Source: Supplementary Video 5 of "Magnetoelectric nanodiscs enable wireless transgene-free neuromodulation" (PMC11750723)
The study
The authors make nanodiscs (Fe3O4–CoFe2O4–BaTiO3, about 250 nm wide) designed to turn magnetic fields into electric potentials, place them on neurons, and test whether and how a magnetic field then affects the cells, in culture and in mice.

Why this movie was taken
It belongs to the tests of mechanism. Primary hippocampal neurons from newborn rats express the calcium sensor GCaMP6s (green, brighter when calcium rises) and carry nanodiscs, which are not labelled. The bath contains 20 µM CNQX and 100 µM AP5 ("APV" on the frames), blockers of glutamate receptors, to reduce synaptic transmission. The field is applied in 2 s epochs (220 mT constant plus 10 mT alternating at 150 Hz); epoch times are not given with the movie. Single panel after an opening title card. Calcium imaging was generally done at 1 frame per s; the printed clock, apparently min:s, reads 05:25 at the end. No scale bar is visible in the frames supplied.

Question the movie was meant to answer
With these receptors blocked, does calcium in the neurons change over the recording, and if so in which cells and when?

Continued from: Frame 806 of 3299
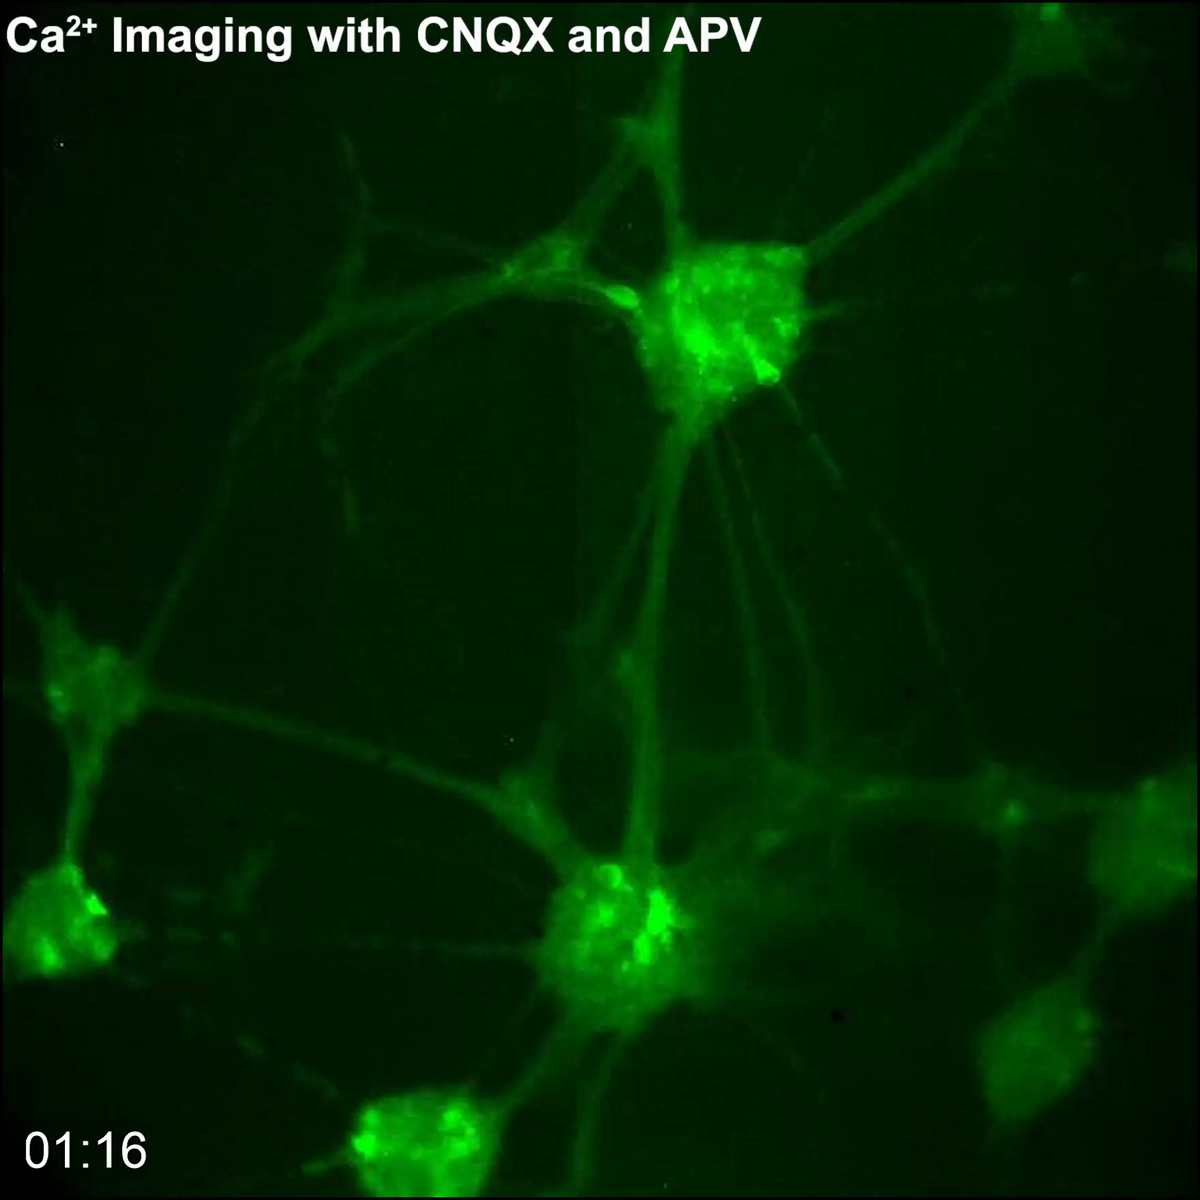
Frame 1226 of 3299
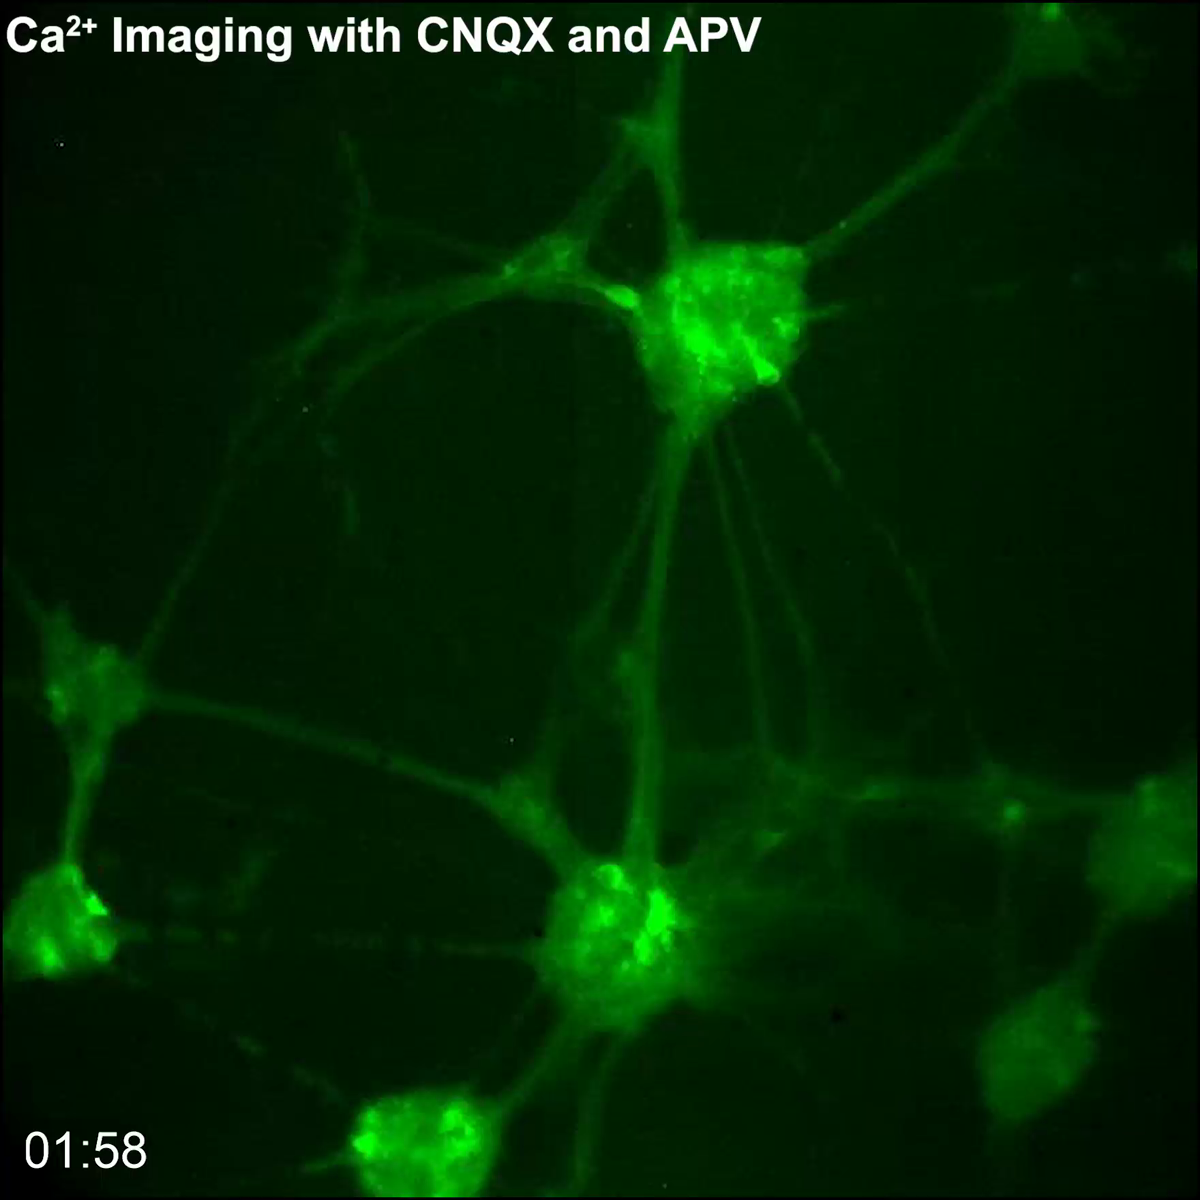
The network stays quiet as a whole from 01:16 to 01:58, with no shared rise and no field label, but one part of it is briefly active. At about 01:47 the bundle running from the upper clump to the small group of cells beyond it brightens by about a quarter within one sample, along with a 2–3% rise across the upper clump. Both hold for about 6 s and fall back by 01:54, while the central and left-hand clumps do not change.

A step this abrupt, confined to one clump and one of its pathways, probably means that a few neurons with axons or dendrites in that bundle fired for several seconds without recruiting their neighbours. That is what weakened coupling predicts: with recurrent excitation largely blocked, local firing can stay local.

Elsewhere the resting signal keeps creeping up, by about 3% in the large clumps. Slow recovery of resting calcium or a gradual rise in background firing could do this; bleaching would work the other way. The long quiet makes the rises near 00:28, 00:34 and 00:37 look less like frequent spontaneous bursting, but only another field epoch can test whether the field drives them.

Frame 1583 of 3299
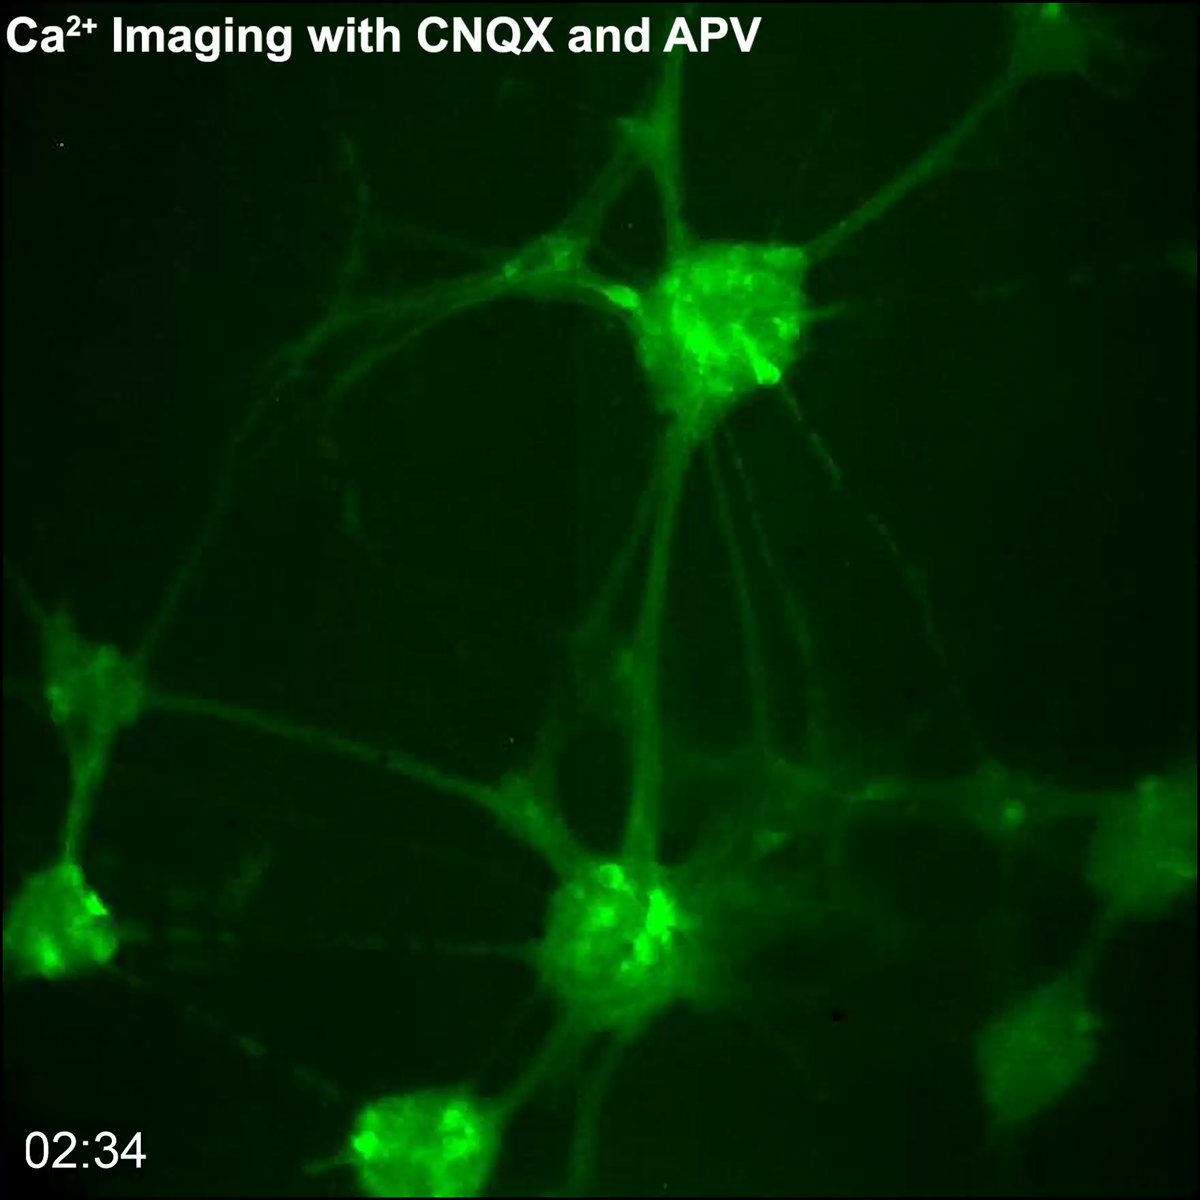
The neurons do not respond to a second marked field epoch. The field label is ON from 01:58 to 02:00, yet GCaMP6s stays within about 1% of its level in every clump and bundle during the epoch and for the rest of the minute, against rises of 16–67% in the clumps at 00:28. The same field therefore does not drive this network every time. Either the first response depended on an excitable state, perhaps left by the activity that preceded it, or it was coincidental; discs may also have moved or lost contact with membranes, which nothing here reports. The stillness shows too that switching the field does not in itself shift the focus or the signal.

Resting GCaMP6s continues its slow climb, now 7–10% above its 00:45 level in most clumps. If this is calcium, cells may be drifting toward threshold.

From about 02:24 one cell body at the lower edge of the upper clump brightens steadily by about 15% over 8 s and then holds. It may be firing persistently, but its neighbours do not follow by 02:34. No further label appears after 02:00.

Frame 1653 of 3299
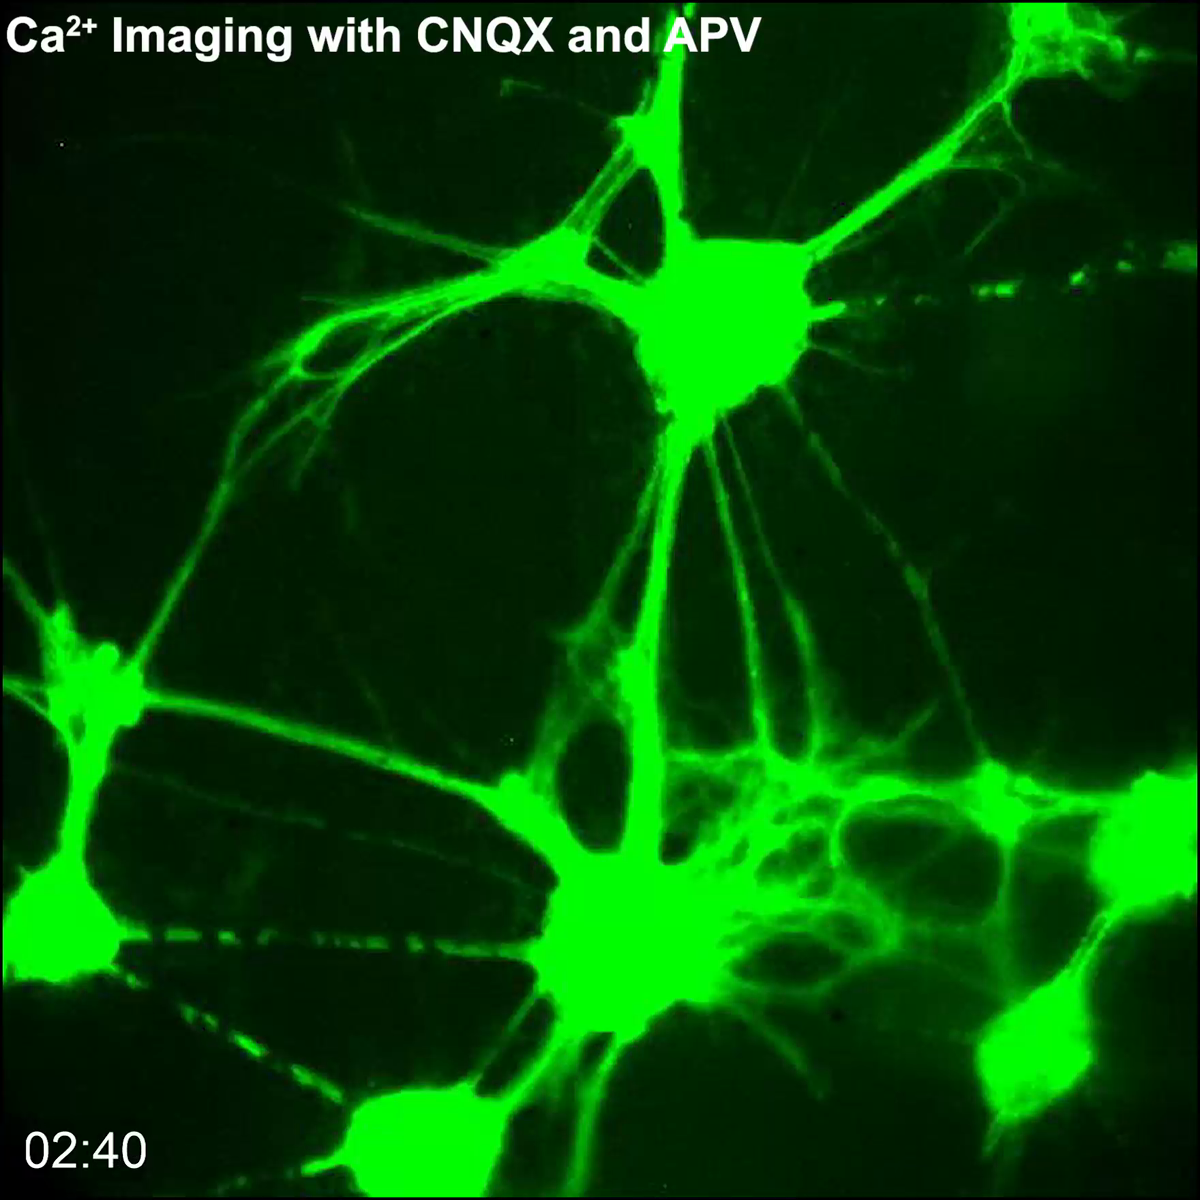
The neurons undergo a massive calcium rise throughout the network, far larger than the rises after the first epoch and about 36 s after the second epoch failed to evoke one. At 02:35 GCaMP6s lifts by roughly 25–50% in most regions, right-hand clumps included; by 02:36 it surges everywhere. The upper, central and bottom clumps saturate at once, so the dimmer right-hand clumps only appear to fill later: where the signal is unsaturated, all regions reach half their rise within about one sample of each other. Nothing large has fallen by 02:40, and saturation hides the peak in somata.

Such a sustained rise probably reflects prolonged firing that holds voltage-gated calcium channels open, perhaps with release from stores. Recruitment of the whole field within about a second fits spread by axons, and is too fast for a spreading depolarization or a slowly mixing solution front. In spinal cord cultures CNQX alone abolished network bursts and left asynchronous firing (PMC7198714), so some other coupling, such as depolarizing GABA or gap junctions, or incomplete block, probably links these cells.

No field label accompanies the rise, so the field is not its immediate trigger. The slow climb in resting signal beforehand may have brought the network toward threshold.

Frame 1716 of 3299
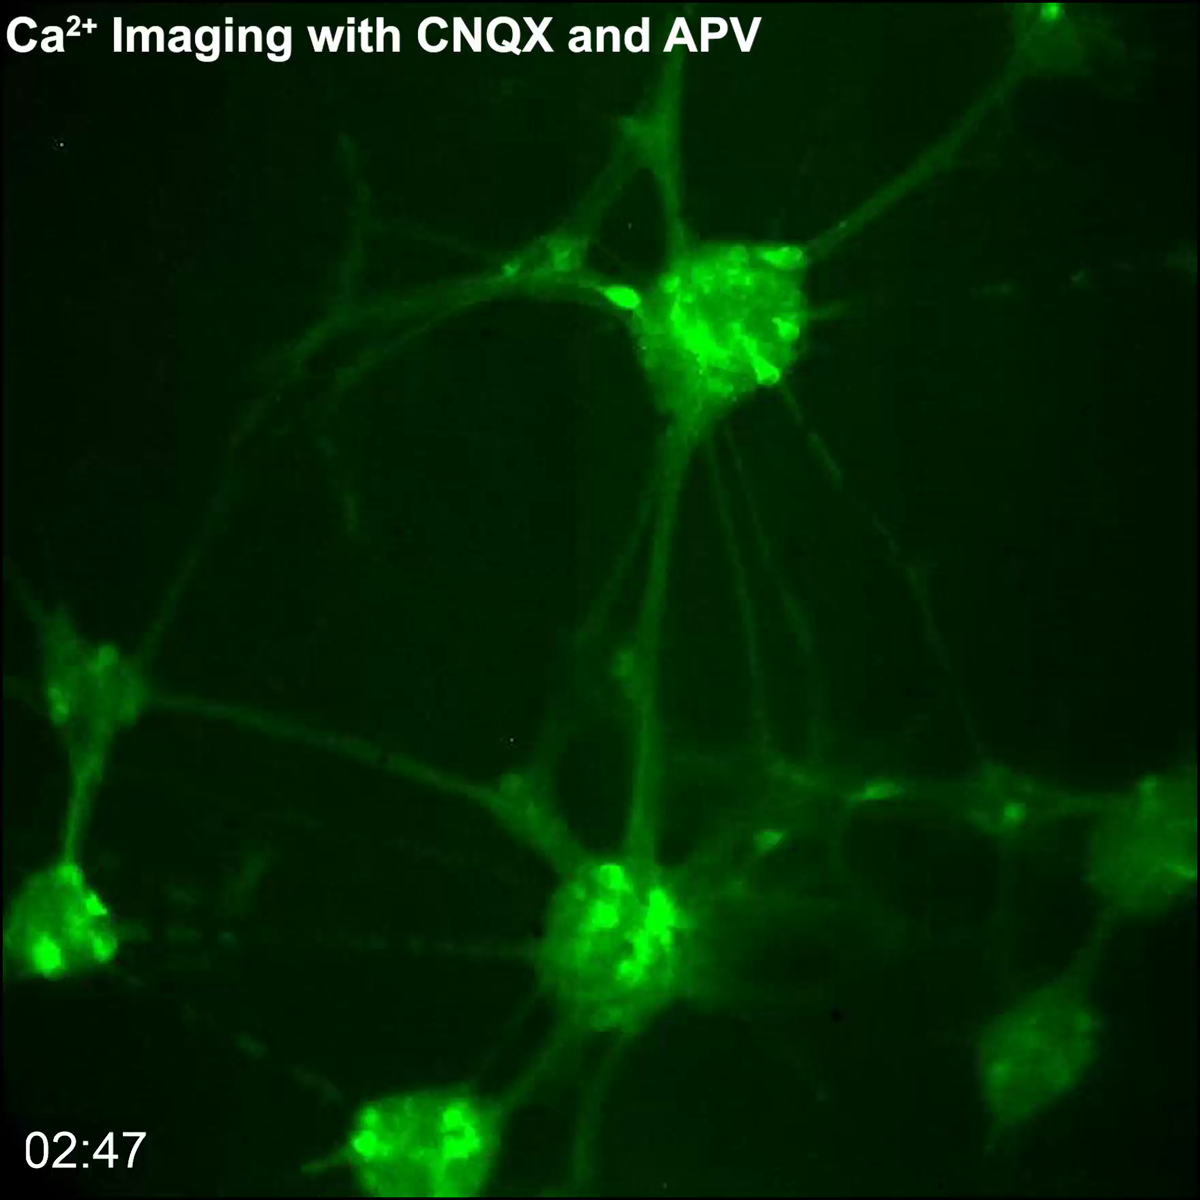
The neurons shut off the massive calcium rise and clear most of it within about 5 s, so the depolarization behind it has ended. The fall is as synchronized as the rise: unsaturated parts of every clump and bundle lose half their signal at about 02:42. The dim right-hand clumps only seem to recover first because they drop below saturation sooner. Bundles ease slightly from about 02:39, before the rest. Cell bodies then clear more slowly than neurites, keeping roughly a quarter of the signal they had at 02:45 by 02:48, against about a seventh in neurites; a few somata in the left-hand and central clumps and beside the upper clump stay bright at 02:47.

Such a fast, shared fall, not far from the sensor's own decay, fits a prolonged synchronous discharge that stops everywhere together, probably ended by calcium-activated potassium currents, sodium-channel inactivation or transmitter depletion. The slower somata fit a larger volume per membrane and heavier calcium loads, with saturation hiding when they began to recover.

The recovery also argues against lethal calcium overload. No field label appears, so the trigger stays unknown.

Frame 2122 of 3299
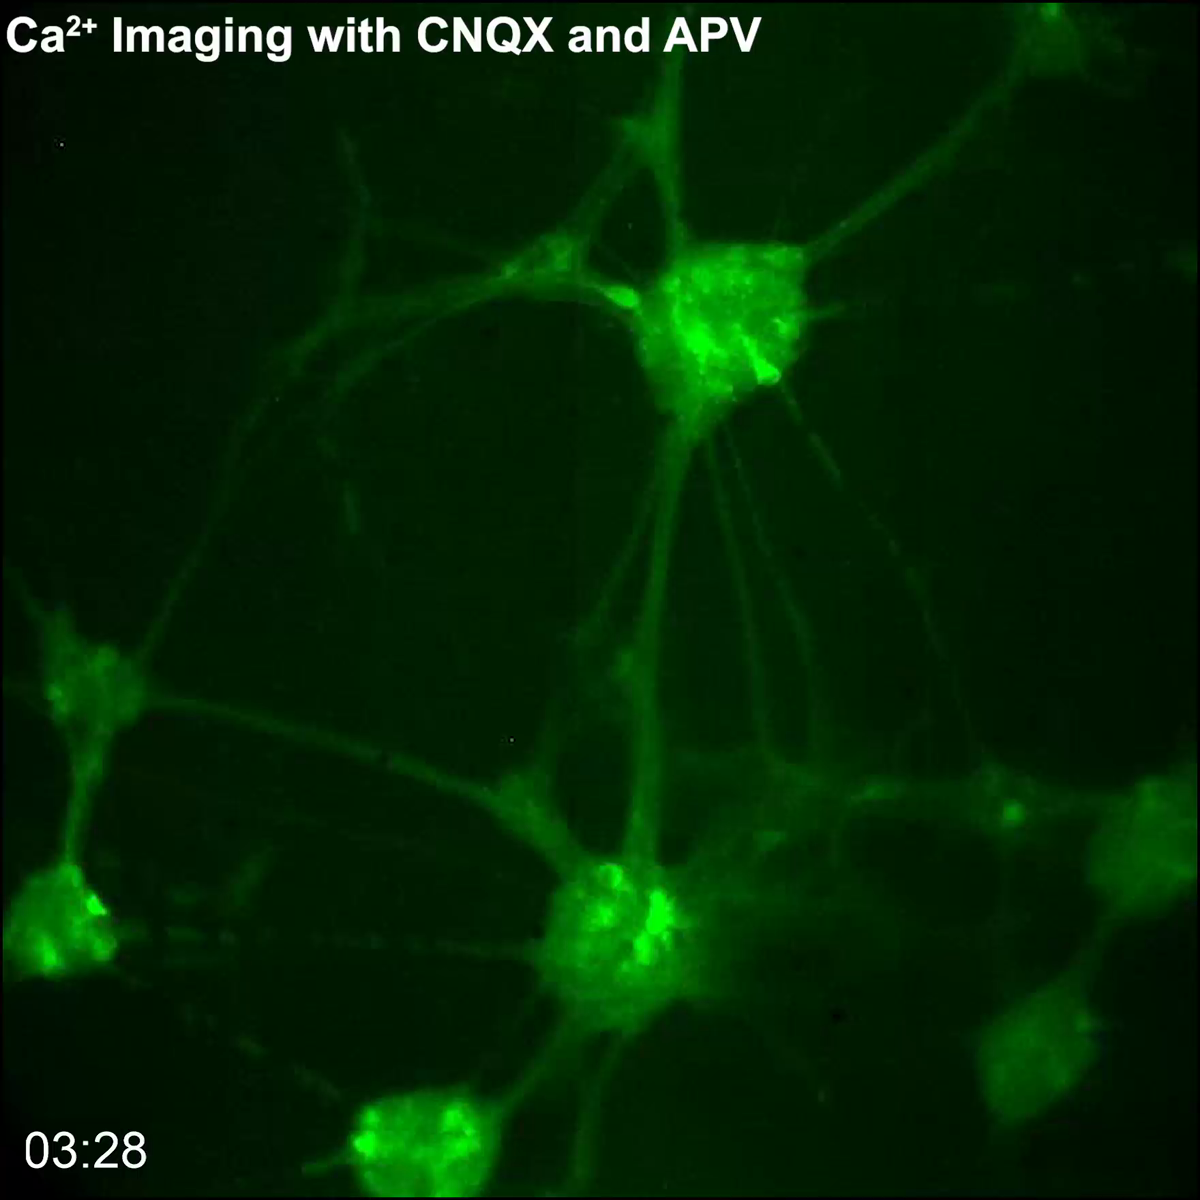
The neurons finish clearing the calcium left from the large discharge and return to quiet. Most of the remaining fall is over by 02:54: the two small cell bodies along the bundle between the central clump and the right-hand cells are back at rest within a few seconds. A bright soma in a left-hand clump lags, and one cell beside the upper clump recovers most slowly, reaching its resting level only around 03:05. After heavy calcium loads, neurons in other preparations often show such a tail as mitochondria release calcium they took up and pumps expel it; here, lingering firing in those cells is equally possible.

Resting GCaMP6s settles 6–7% below its level just before the discharge in the large clumps, close to where it stood at 00:45, and then begins to climb again, by a few per cent up to 03:28. The discharge has thus reset the slow rise. Stronger pumping or a lasting after-hyperpolarization that silences background firing could explain the reset, and the climb may be its gradual release.

The recovered signal and intact processes support a reversible discharge rather than injury. No shared rise or field label appears between 02:47 and the moment the field next comes on.

